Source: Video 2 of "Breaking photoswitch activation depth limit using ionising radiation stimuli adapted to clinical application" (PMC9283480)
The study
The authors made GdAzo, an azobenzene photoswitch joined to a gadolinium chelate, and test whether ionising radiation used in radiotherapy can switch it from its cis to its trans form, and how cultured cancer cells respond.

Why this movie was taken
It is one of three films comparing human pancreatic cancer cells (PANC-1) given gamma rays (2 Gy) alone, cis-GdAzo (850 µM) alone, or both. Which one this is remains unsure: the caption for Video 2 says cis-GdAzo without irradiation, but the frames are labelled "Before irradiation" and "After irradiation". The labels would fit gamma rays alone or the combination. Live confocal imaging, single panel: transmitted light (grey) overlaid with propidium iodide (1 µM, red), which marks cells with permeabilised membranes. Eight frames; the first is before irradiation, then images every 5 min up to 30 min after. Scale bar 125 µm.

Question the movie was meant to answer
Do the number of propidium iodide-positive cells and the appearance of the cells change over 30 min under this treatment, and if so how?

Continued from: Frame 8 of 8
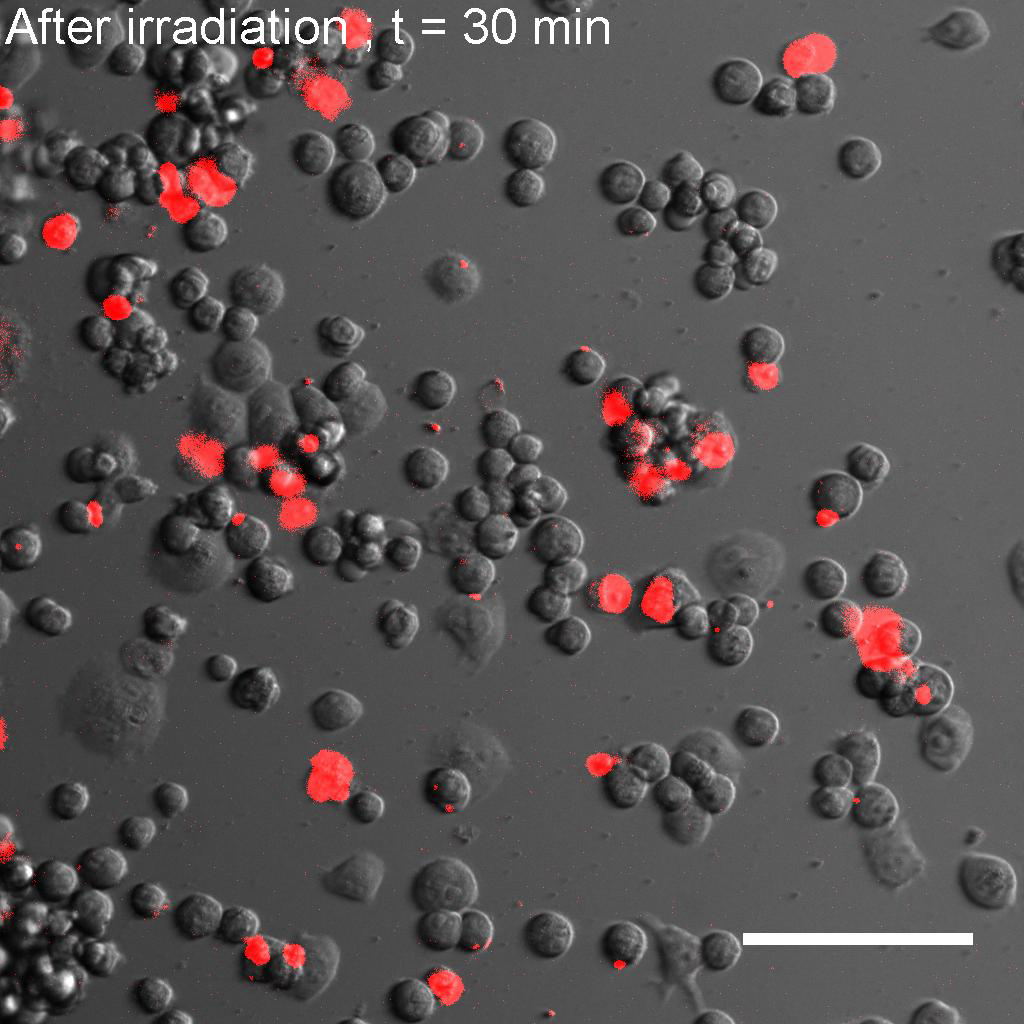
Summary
PANC-1 cells hold on through adhesions, shape their surfaces with an actomyosin cortex and exclude propidium iodide while the membrane is sealed. These functions fail separately here. Before treatment the culture already held many rounded cells and roughly twenty dye-positive bodies. By 1–5 min, pointed and spread cells had drawn into balls, probably through adhesion loss and contraction, without filling. From 1 to 15 min some surfaces became knobbly and smoothed again; the cell above the spread patch was blebbed at 5 min and smooth by 10, suggesting a working cortex.

In the cells that could be followed, membrane failure came later and one by one. One quartet cell showed faint specks at 10 min, a compact spot at 15 and was largely filled at 20. Another carried a broad, clear blister from 1 to 15 min while excluding dye, then was ragged and filled at 20. A granular cell in the lower central cluster was diffusely positive at 20 min and bright by 25. A large smooth cell at the left edge probably failed between 25 and 30 min. More spread cells had rounded by 30 min, yet most cells remained sealed.

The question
Partly answered. Propidium iodide-positive bodies rose modestly, from about 21 to 29, and their total area roughly doubled, most steeply after 25 min (frames 1 and 8). Three cells convincingly filled in place (frames 4–7) and a fourth probably did (frame 8); other apparent gains, especially in moving clusters, could be drift, rotation or focus. Appearance changed more: spread cells rounded, and surfaces blebbed and smoothed in both directions (frames 2–8).

Counted the same way, positive bodies in the gamma-only companion film rose from about 13 to 25 and their area 2.5-fold, while in the combination film they rose from about 11 to 49 and ninefold, with a large jump already at 1 min. This film therefore behaves like a control. It lacks the arrows of the combination film and is most likely cis-GdAzo alone, as its caption says; its irradiation label may be a shared template, but the two controls could also have been swapped. The cause of its deaths is not answered: with one field per treatment, prior stress, no untreated control and an unknown gap before 1 min, a mild treatment effect cannot be separated from handling or ongoing death, and dye cannot report the isomer. Replicate counts and untreated cells are needed.

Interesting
1. Two routes to leakage are suggested. The quartet cell was briefly lobed at 1 min but smooth at 5 min, before any dye, and filled gradually over 10–25 min; another filled within five minutes after carrying a blister for about 14 min. Only one cell shows each clearly. Faster imaging with a membrane marker, calcium reporter and annexin V could distinguish slow local injury from swelling and rupture, as seen after electrical permeabilisation [PMC3720895].

2. Blebbing poorly predicts death: knobbly cells often smoothed, while the granular cluster cell leaked. Blebs elsewhere grow and retract within a few minutes [PMC4632591], so these frames miss most cycles. ATP and membrane repair may decide the outcome. Reversibility is fairly certain, the mechanism a guess. Actin and ATP reporters, with myosin inhibition, would test it while tracking each cell's fate.

3. A broad, irregular positive patch among the right-hand cells was present at baseline and stayed nearly the same size to 30 min, with neighbours still around it. It could be DNA spilled from a lysed cell, perhaps acting as glue, or simply collapsed dead cells. Confidence is low. DNase treatment, an extracellular DNA stain and three-dimensional imaging would discriminate.

